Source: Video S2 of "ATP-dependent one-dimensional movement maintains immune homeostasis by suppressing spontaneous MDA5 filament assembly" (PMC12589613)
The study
The authors use single-molecule fluorescence (prism-type TIRF) microscopy to watch purified human MDA5, an innate immune sensor of viral double-stranded RNA (dsRNA), on individual RNA molecules, and ask how its ATPase activity affects its behaviour and assembly. There are no cells in this movie.

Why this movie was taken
It belongs to experiments using more MDA5 than in the single-protein recordings (15 nM rather than 3 nM in the methods; the movie note gives no concentration). Imaging buffer normally contains 2 mM ATP. One panel, two merged channels: green is Cy3-labelled MDA5; red is an 11.6-kb dsRNA, about 2.5 µm long on average, stretched and attached to the surface at both ends. The RNA was stained with SYBR Gold after recording to locate it. No flow during imaging, 23 °C. The standard interval is 5 s per frame; the printed clock runs from 00:00 to 16:35, labelled "sec" but apparently minutes:seconds. Scale bar 500 nm.

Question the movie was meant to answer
At this protein level, where does MDA5 signal appear relative to the dsRNA, and how do its position and brightness change over time, if at all?

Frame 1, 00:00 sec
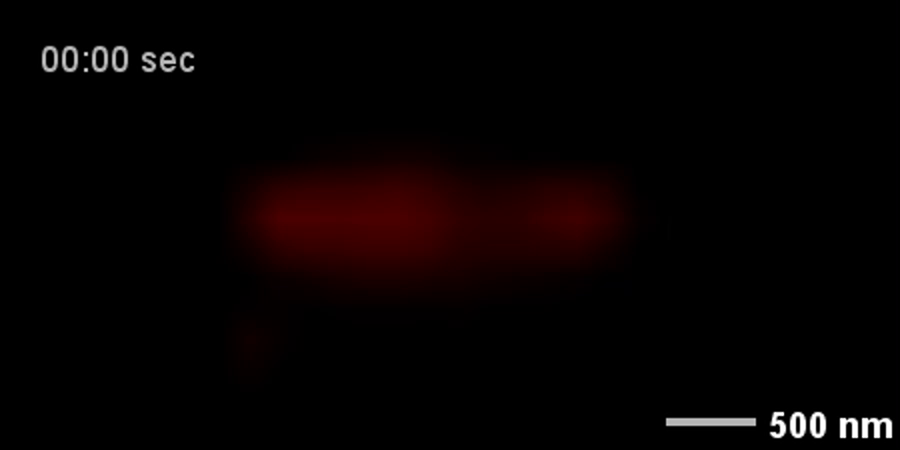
MDA5 is a cytosolic sensor that recognises long viral dsRNA: its helicase domains and C-terminal domain close around the duplex, and its paired CARDs pass the signal on to MAVS. In earlier work, MDA5 stacked cooperatively into filaments along dsRNA, and ATP hydrolysis remodelled these assemblies and helped release the protein, particularly from short duplexes. Here the system is reduced to purified Cy3-MDA5, one tethered RNA and, normally, ATP, so any change must come from binding, unbinding, movement along the RNA, assembly or dye bleaching. With more protein than in the single-molecule recordings, several MDA5 molecules could meet on one duplex, and the test is whether they spread, move or build up at particular sites.

At the start, the RNA carries no detectable MDA5: the duplex spans roughly 2.1 µm between its anchored ends, with no Cy3 signal along it or beside it. That is shorter than the roughly 3.2 µm contour expected for 11.6 kb of A-form RNA, so the molecule is probably extended but not fully taut. Because SYBR Gold was added after recording, the RNA signal is a fixed map of the track; its uneven brightness cannot report MDA5 binding or RNA motion during the movie.

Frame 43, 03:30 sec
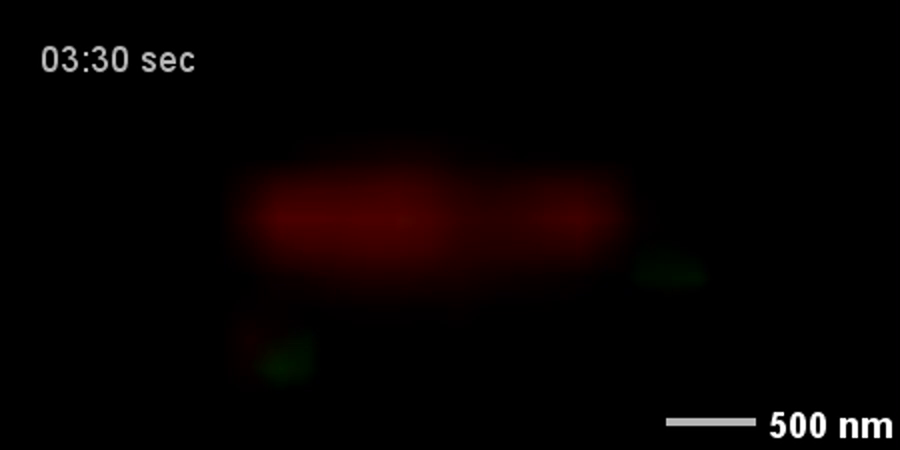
MDA5 has not built a lasting assembly on the duplex in these three and a half minutes: the RNA shows no sustained Cy3 signal, and one barely visible speck near its middle at 02:55 is gone by 03:30, too weak to count as a binding event. The duplex could hold hundreds of MDA5 molecules (about 14-15 bp each in published filament structures), so bare track suggests that stable nucleation is slow at this concentration. Brief visits could still be missed, and a lone Cy3-MDA5 may fall below the display threshold.

The only clear Cy3 signal at 03:30 is two faint patches off the duplex, one about 0.4 µm beyond an end and one roughly 0.8 µm to the side. These are probably MDA5 stuck transiently to the surface, or background. The second lies beside a weak SYBR Gold patch, so a stray RNA fragment there is possible, but the two signals only partly meet. Neither patch shows assembly on the tethered RNA.

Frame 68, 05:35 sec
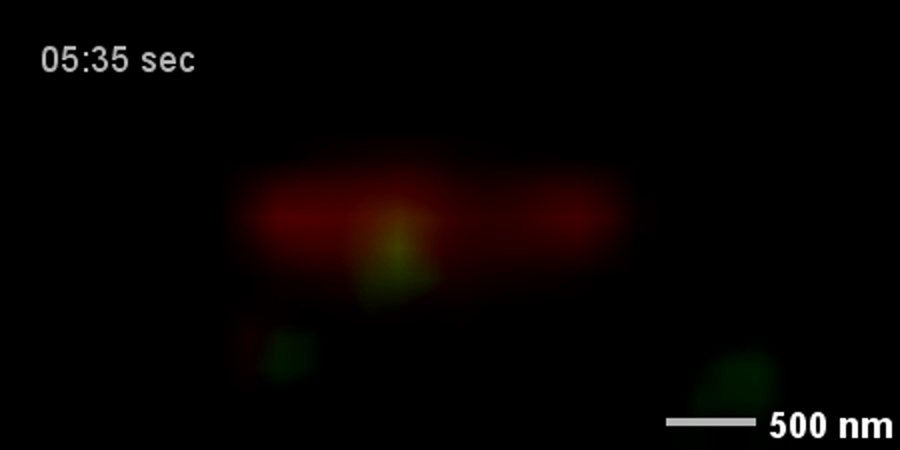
MDA5 has now established a lasting foothold on the duplex, about 40% of the way along from the end nearer the stray RNA patch. Its Cy3 signal is a bare speck at 03:50, wavers through 04:30, strengthens from 04:55 and has been present in every frame since, although its total light at 05:35 is no higher than at 05:10. The simplest reading is that MDA5 is now being held at one site, perhaps with a second molecule or more joining; without single-dye calibration, the number is unknown. The signal scatters by 0.1-0.2 µm, as expected for so dim a spot, so neither translocation nor filament spreading along the track can yet be judged.

The cluster centres nearly 0.2 µm to one side of the RNA's axis at 05:35 but nearer the axis in other frames. Slack RNA, imperfect channel alignment or a noisy dim signal could explain that, and MDA5 stuck to the glass alongside remains possible.

Away from the duplex, Cy3 patches also come and go. One just beyond the far RNA end shows at 04:25-04:35, near where a patch stood at 03:30, and another more than 1 µm away, from 05:20, is at least as bright as the RNA spot in most frames. At this stage, then, the RNA spot need hold no more MDA5 than a patch on the glass, and what sets it apart is persistence. The 02:55 speck, dismissed earlier, may have been an early visit to this site.

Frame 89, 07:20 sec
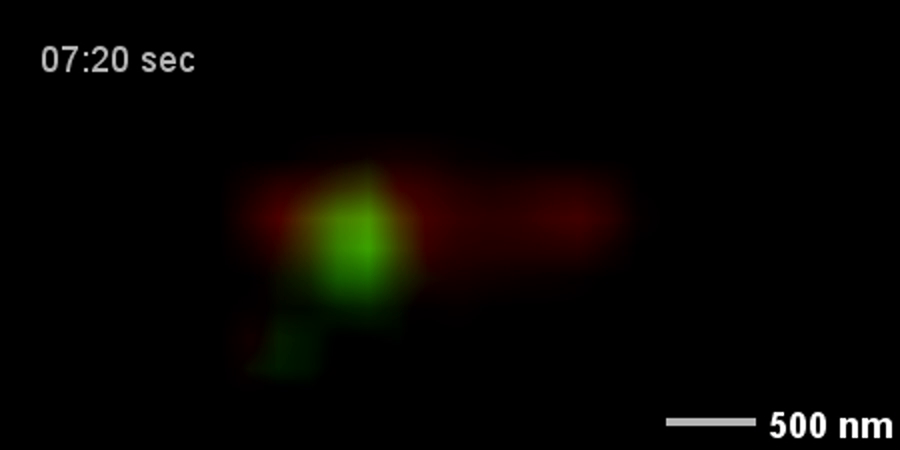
MDA5 is now accumulating on the duplex and drifting along it at the same time. After a brief dim spell at 05:40-05:45, the Cy3 signal passes its earlier best by 05:55 and climbs to by far its brightest at 07:20, about six times the displayed light of 05:35. Bleaching can only remove signal, so arrivals probably outpace losses, with bound MDA5 helping to recruit or retain more; RNA bobbing closer to the surface could add a little. The signal is still one compact spot with the rest of the track bare. A filament of several dozen molecules at about 4 nm each would still look like this, so stacking and a less ordered cluster cannot be told apart.

From 05:40 to 07:20, the cluster's centre moves from about 0.7 to 0.5 µm from the nearer RNA end, at roughly 2 nm/s, in many small steps of mostly the same direction. That is well beyond the frame-to-frame scatter of about 20 nm. Directional sliding would do this, and so would new binding on one side with loss on the other. The spot stays within about 0.1 µm of the RNA axis in most frames, so protein fixed to the glass is a poor explanation.

Off the RNA, one patch beyond the far end matches the cluster's brightness at 06:15-06:30 and is gone at 06:35. It briefly reappears at the same place at 07:05, as expected for a sticky spot on the glass or a blinking molecule.

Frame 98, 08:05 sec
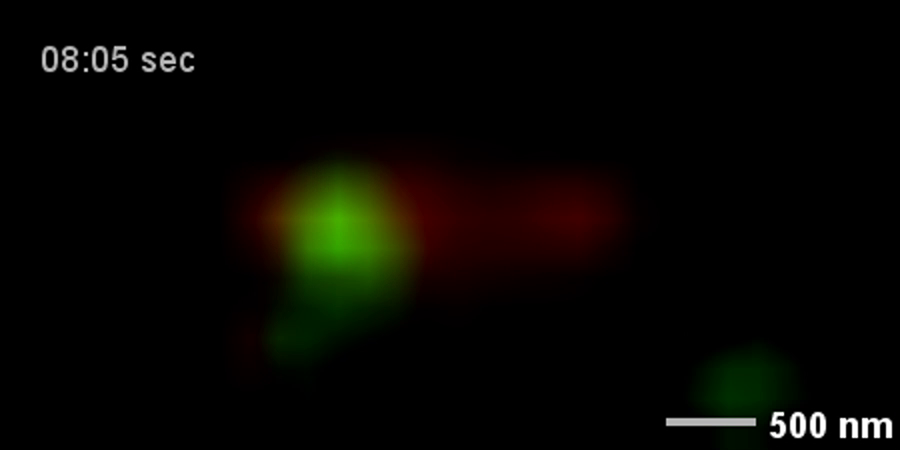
MDA5 is still being added to its cluster on the duplex. The Cy3 peak dips around 07:35 and recovers by 07:40, and the displayed light ends about 30% above its 07:20 level because the spot has widened as well as brightened. By 08:00 its centre touches the brightest level this movie can show, so further gains will appear as a wider bright core rather than a brighter one. Arrivals probably still exceed losses. ATP should normally be present, yet the cluster shows no sign of net disassembly, and the rest of the track stays bare.

The cluster's centre shifts a little further toward the nearer RNA end, to about 0.47 µm from it, mostly by 07:35. This continues the earlier drift in the same direction. A slide, biased gain and loss of MDA5, or RNA motion could each explain it. At 08:00 the signal sits right on the RNA axis, which again favours binding to the duplex over sticking to the glass.

MDA5 signal near the stray RNA patch fades and returns, at 08:05 blurring into the main cluster. This could be brief binding nearby, but the overlap is no evidence of a physical bridge. The distant off-RNA patch appears briefly at 07:40 and again at 08:05, at the same place as before.

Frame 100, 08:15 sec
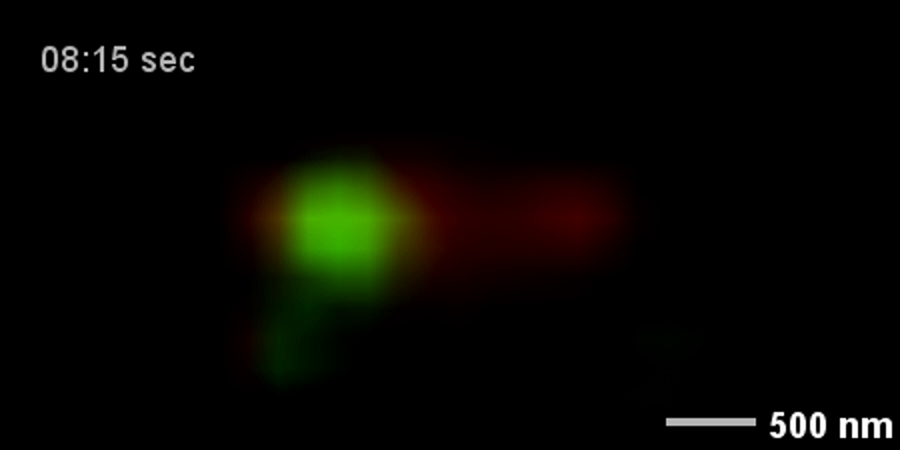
MDA5 is adding to its cluster on the duplex: the bright core of the Cy3 signal is broader at 08:15 than at 08:05, and the displayed light is more than a quarter higher. The core is already at the top of the display range, so extra protein shows as a wider core. Ten seconds is short, but this gain extends a rise that has run for more than two minutes, so recruitment or retention by protein already bound is a reasonable reading. The centre has not moved measurably along the RNA in this interval. The broadening of a saturated spot does not show a filament spreading, and the rest of the track stays bare.

MDA5 off the RNA behaves differently. The distant patch brightens at 08:10 and is virtually gone five seconds later, as expected if one or a few molecules left the surface, or their dyes bleached or blinked. The cluster on the RNA outlasts such visits; its displayed light is about four times that of the patch at its brightest here, and that is a lower limit because the core is clipped. It therefore probably holds several molecules, so single losses do not erase it. The weak signal near the stray RNA patch persists but no longer merges so fully with the cluster, giving still less reason to infer a bridge.

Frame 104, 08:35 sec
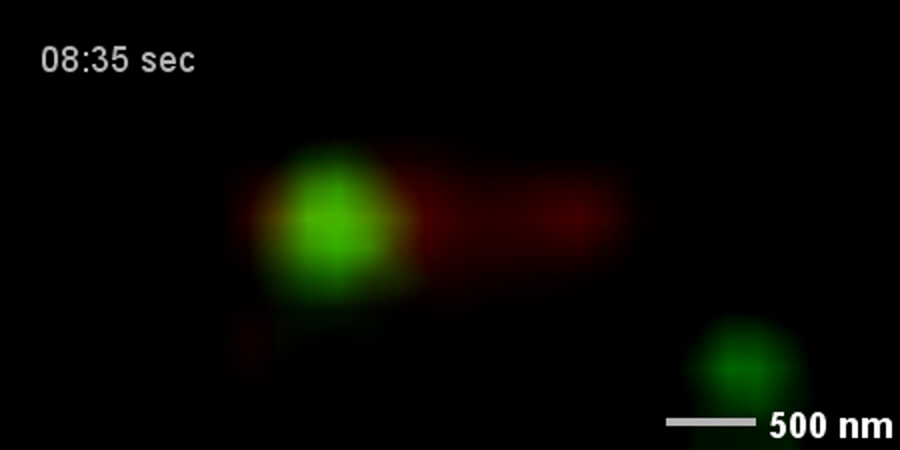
MDA5 is keeping what it gained on the duplex. The Cy3 light rises a little more by 08:20, eases by 08:30 and is back at 08:35 to slightly above its 08:15 level, well above 08:05. The broader core was therefore real growth that has held for 20 s, with arrivals and losses now closer to balance. The centre creeps by less than 0.1 µm toward the nearer RNA end, in line with the earlier drift, and the rest of the track is bare, so filament spreading is not evident.

Off the RNA, a Cy3-MDA5 patch appears within one 5 s interval at 08:35, more than 1 µm from the far RNA end, where no SYBR Gold signal marks RNA. It lies within about 0.1 µm of where the distant patch stood at 08:10 and at several earlier times. A place on the glass that repeatedly catches MDA5, or one stuck molecule whose dye blinks, would explain this. Its displayed light is about a third of the cluster's, which is itself clipped. If the patch is one or two molecules, the cluster holds at least a few, though the number stays uncalibrated. The signal near the stray RNA patch has nearly vanished, consistent with weak or transient binding there, or bleaching.

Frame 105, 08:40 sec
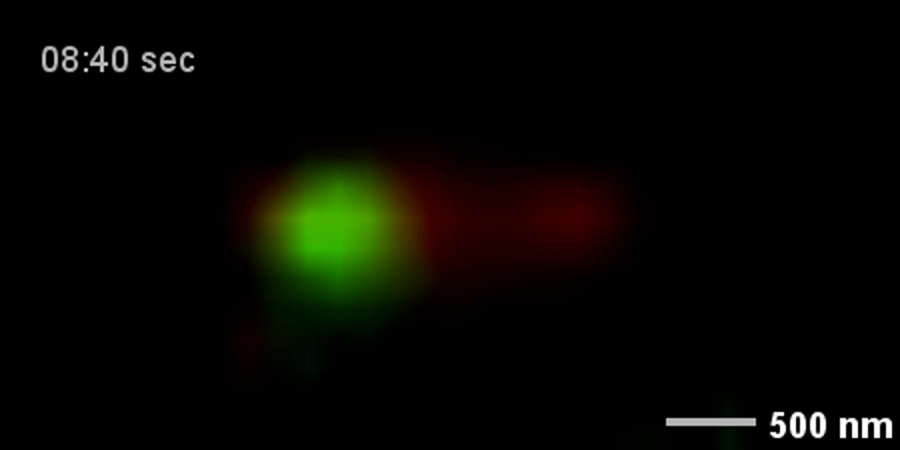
MDA5 stays on the duplex while its off-RNA neighbour disappears: the distant Cy3 patch of 08:35 is all but gone at 08:40, so it was visible in only one frame and lasted less than about 10 s. Such an abrupt arrival and loss fits one or a few molecules touching the glass and releasing, though bleaching or blinking could also end the signal. The same place has lit up several times since 05:20, always briefly or intermittently, so either it catches MDA5 repeatedly or a stuck molecule blinks. The pattern cannot calibrate how many molecules the cluster holds.

The cluster keeps its position along the RNA and is only marginally larger, and the rest of the track stays bare. Its faint fringe toward the stray RNA patch is slightly stronger, no more than earlier flicker. Binding to the duplex, probably helped by contacts between neighbouring MDA5 molecules, would explain why this site retains signal or replaces losses while the glass does not.

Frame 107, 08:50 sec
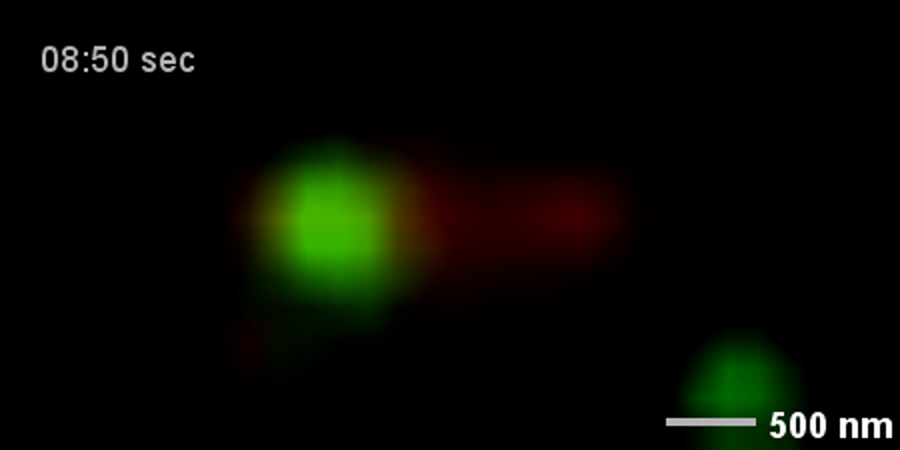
MDA5 has taken another step of growth on the duplex. The cluster's Cy3 core is broader at 08:50, and its displayed light is about a fifth above 08:40 and roughly twice its 07:20 level. More MDA5 molecules have probably joined, since the core is clipped and the true gain can only be larger. The cluster's shift is under 0.1 µm, and the remaining track is bare, so the growth stays compact rather than spreading as a visible filament.

Off the RNA, the Cy3-MDA5 patch more than 1 µm from the far RNA end is absent at 08:45 and prominent at 08:50, within about 0.1 µm of its 08:35 position. Blinking of a stuck molecule, or repeated landing on a sticky patch of glass, would explain these returns. No SYBR Gold signal marks RNA there, so dsRNA binding is not indicated. Weak MDA5 signal near the stray RNA patch rises at 08:45 and fades again.

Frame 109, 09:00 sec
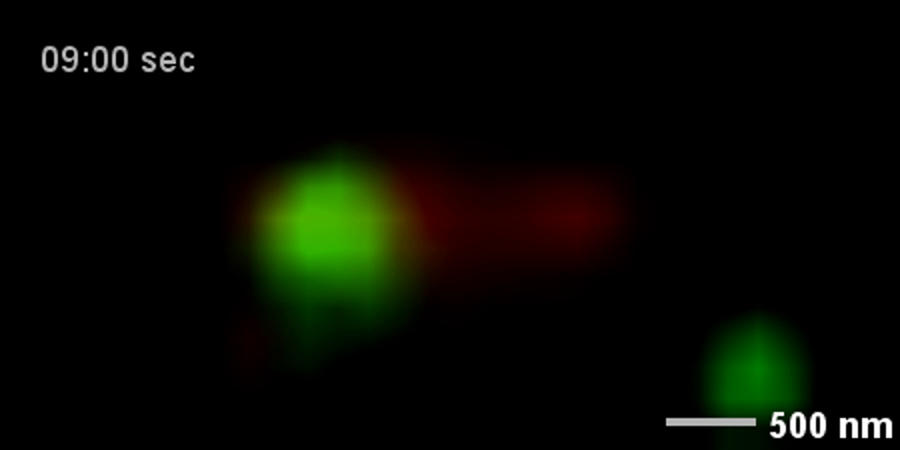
MDA5 keeps the gain it made by 08:50: the broad Cy3 core persists through 08:55 and 09:00 with the displayed light level. Molecules retained by neighbours already on the duplex would explain this. The spot is still compact and the rest of the track stays bare, so there is no visible filament spreading. Its centre moves by only a few hundredths of a micrometre, again toward the nearer RNA end, which fits the slow drift seen since 05:40.

Off the RNA, the MDA5 patch beyond the far end now lasts for three consecutive frames, at least about 10 s, wandering by about 0.1 µm. That favours protein stuck to the glass over repeated brief landings. What distinguishes the RNA cluster is lasting minutes and brightening, not merely outliving one frame. The patch also sits where patches stood at 05:40 and 06:30, so the field itself has not drifted with the cluster. MDA5 signal extending toward the stray RNA patch also strengthens by 09:00, within its earlier flicker and still no proof of a bridge.

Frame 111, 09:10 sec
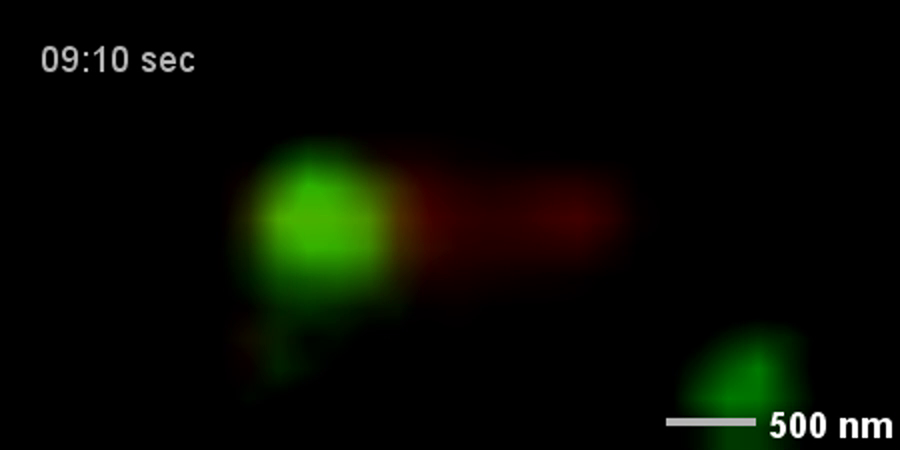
MDA5 keeps its cluster on the duplex at about the largest size so far: the Cy3 core narrows a little at 09:05 and at 09:10 its displayed light is slightly above any earlier frame, more than twice the 07:20 level. Growth is now slowing, so MDA5 is probably being lost or bleached nearly as fast as it arrives.

The cluster's centre has drifted further toward the nearer RNA end and now lies about 0.36 µm from it, against about 0.7 µm at 05:40. Over those three and a half minutes the movement is nearly steady, about 1.5 nm/s, with a scatter of only about 20 nm, so it is directional rather than wander. The glass-bound patches hold their places over the same time, so the stage did not drift. Slow sliding powered by ATP is a plausible cause; binding on one side with loss on the other, or movement of the slack RNA, could look the same. The rest of the track stays bare.

Off the RNA, the MDA5 patch has now lasted about 20 s with changing shape but little net movement, supporting protein stuck to the glass. The weak signal near the stray RNA patch thins again and nearly separates from the cluster, further weakening the case for a bridge.

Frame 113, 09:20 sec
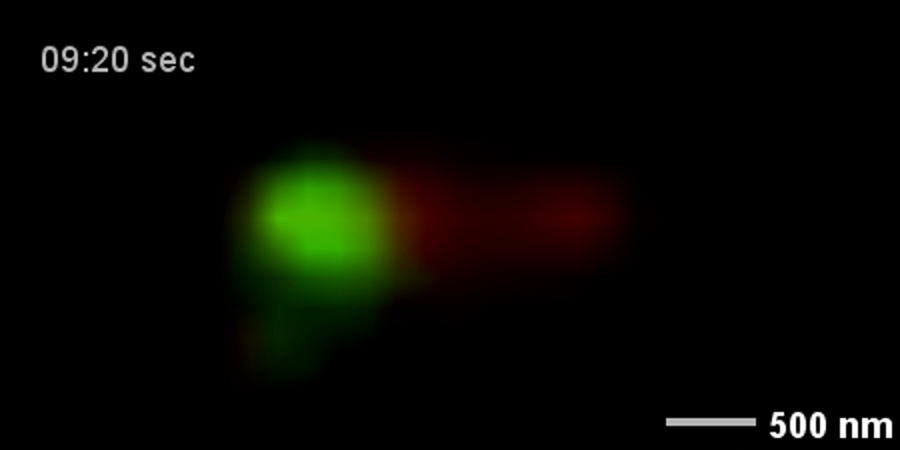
MDA5 keeps its cluster on the duplex while the off-RNA protein is lost from view. The distant Cy3 patch, visible since 08:50, is still clear at 09:15 and gone at 09:20, after about 25-30 s. With no gradual fading beforehand, this near single-step loss suggests one or very few labelled molecules releasing, bleaching or blinking. "Stuck to the glass" therefore describes a stay of tens of seconds, not permanent attachment, and this patch may yet reappear as it seemed to at 08:50.

The cluster's Cy3 core is slightly smaller at 09:15 and 09:20 than at 09:10, within its usual flicker, and its position along the RNA is unchanged. A cluster of several molecules could lose one without vanishing, or replace it from solution, though the number remains uncalibrated. The rest of the track stays bare. Weak MDA5 signal toward the stray RNA patch spreads a little again, no more than before.

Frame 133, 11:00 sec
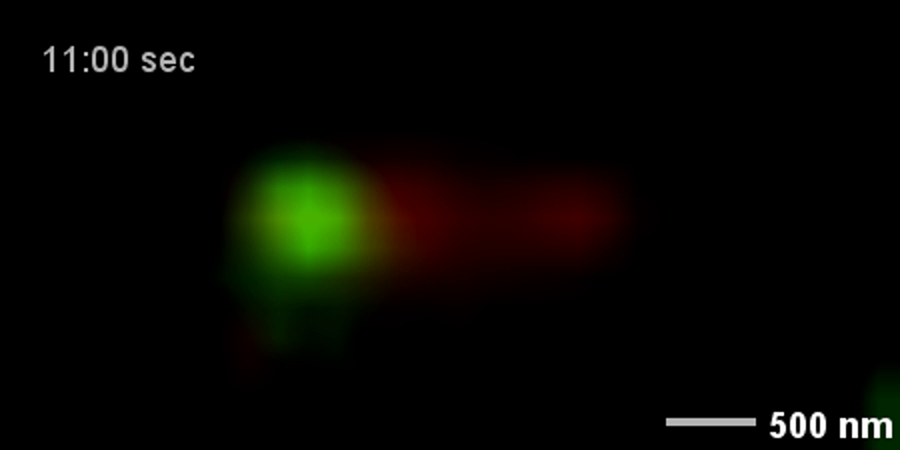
MDA5 has stopped adding to its cluster on the duplex and is losing some of it. The displayed Cy3 light is greatest around 09:30-09:35, lower by 10:25, and after a partial recovery at 10:45 is at its lowest of this interval at 11:00, more than a quarter below the maximum. The core's centre is still at the display limit, so the loss shows as a smaller spot. Some MDA5 may be leaving faster than it is replaced, perhaps helped by ATP hydrolysis, but bleaching would look the same.

The cluster has also slowed. Its centre moves only about 0.04 µm toward the nearer RNA end between 09:20 and 11:00, roughly 0.4 nm/s against 1.5 nm/s before, and now lies about 0.3 µm from that end. The larger assembly may be a poorer mover, or the anchored end may be getting in the way; the spot is almost as wide as that remaining distance, so its centre is also harder to interpret there. The rest of the track stays bare.

MDA5 signal toward the stray RNA patch is strongest between about 09:30 and 09:55, then weakens and flickers while the cluster persists, suggesting less stable binding there. Far from the duplex, a new Cy3 patch at the edge of the field strengthens by 11:00 with no SYBR Gold beneath it, probably protein on the glass.

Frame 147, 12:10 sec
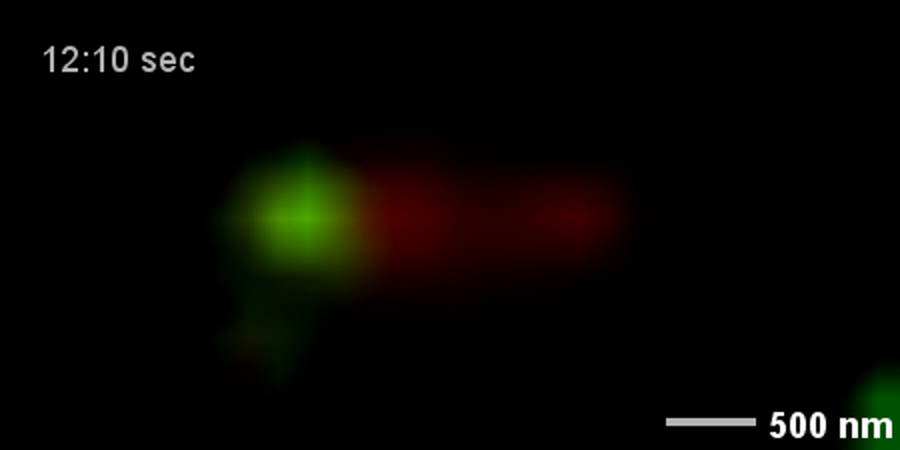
MDA5 is now losing labelled protein from its cluster faster than it gains it. The Cy3 core holds at 11:10-11:30, contracts from 11:35, and its centre is off the display limit and dimmer by 12:00-12:10, when the displayed light is about a third below 11:00. This fading by degrees, rather than all at once, fits several labelled molecules going one or a few at a time. ATP hydrolysis could be helping MDA5 release, but bleaching predicts the same fade, and no ATP-free comparison is shown here.

The cluster's centre moves only about 0.03 µm further toward the nearer RNA end, now about 0.25 µm away, and the rest of the duplex stays bare. MDA5 is therefore not visibly redistributing along the RNA. Loss at the end itself cannot be excluded, because that distance is close to the optical limit.

Off the RNA, the distant Cy3 patch strengthens over the same minute, which argues against a general drop in illumination or focus. MDA5 signal toward the stray RNA patch flickers and is weak again by 12:10.

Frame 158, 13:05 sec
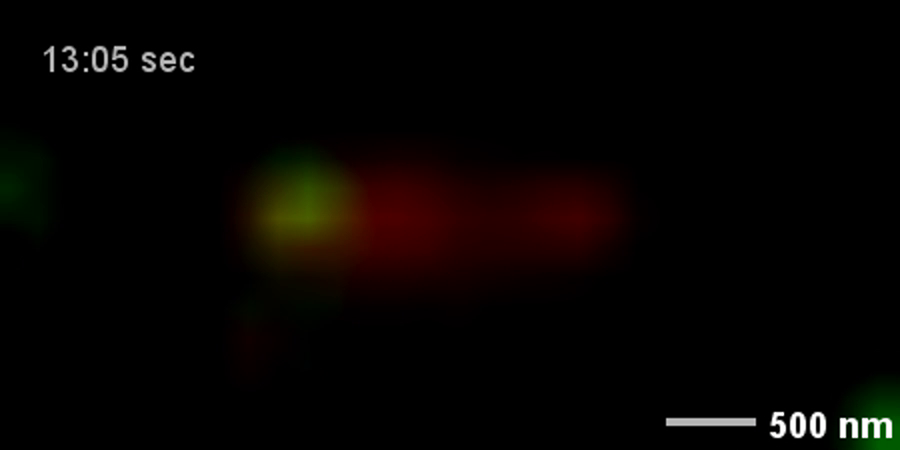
MDA5's labelled cluster on the duplex keeps shrinking. The Cy3 signal falls by 12:20, partly recovers at 12:40-12:45, then drops to its dimmest of this decline at 13:05, about 40% of the 12:10 light. The rebound suggests that some MDA5 still joins the site, or that dyes blink, while the overall loss could come from release, perhaps ATP-driven, or from bleaching.

The remaining protein stays 0.2-0.25 µm from the nearer RNA end and the rest of the duplex carries no separate signal, so this is loss without visible spreading. Its centre stays within about 0.1 µm of the RNA axis, now slightly to the side away from the stray RNA patch; slack RNA or a dimmer, noisier signal could explain that.

MDA5 signal near the stray RNA patch flares at 12:20 and is almost gone by 13:05, again consistent with weaker binding. The distant patch dims at 12:20 and 12:45, making it only a rough control for illumination, although the cluster stays fairly bright at 12:45. Another faint patch comes and goes beyond the nearer RNA end, probably MDA5 on glass.

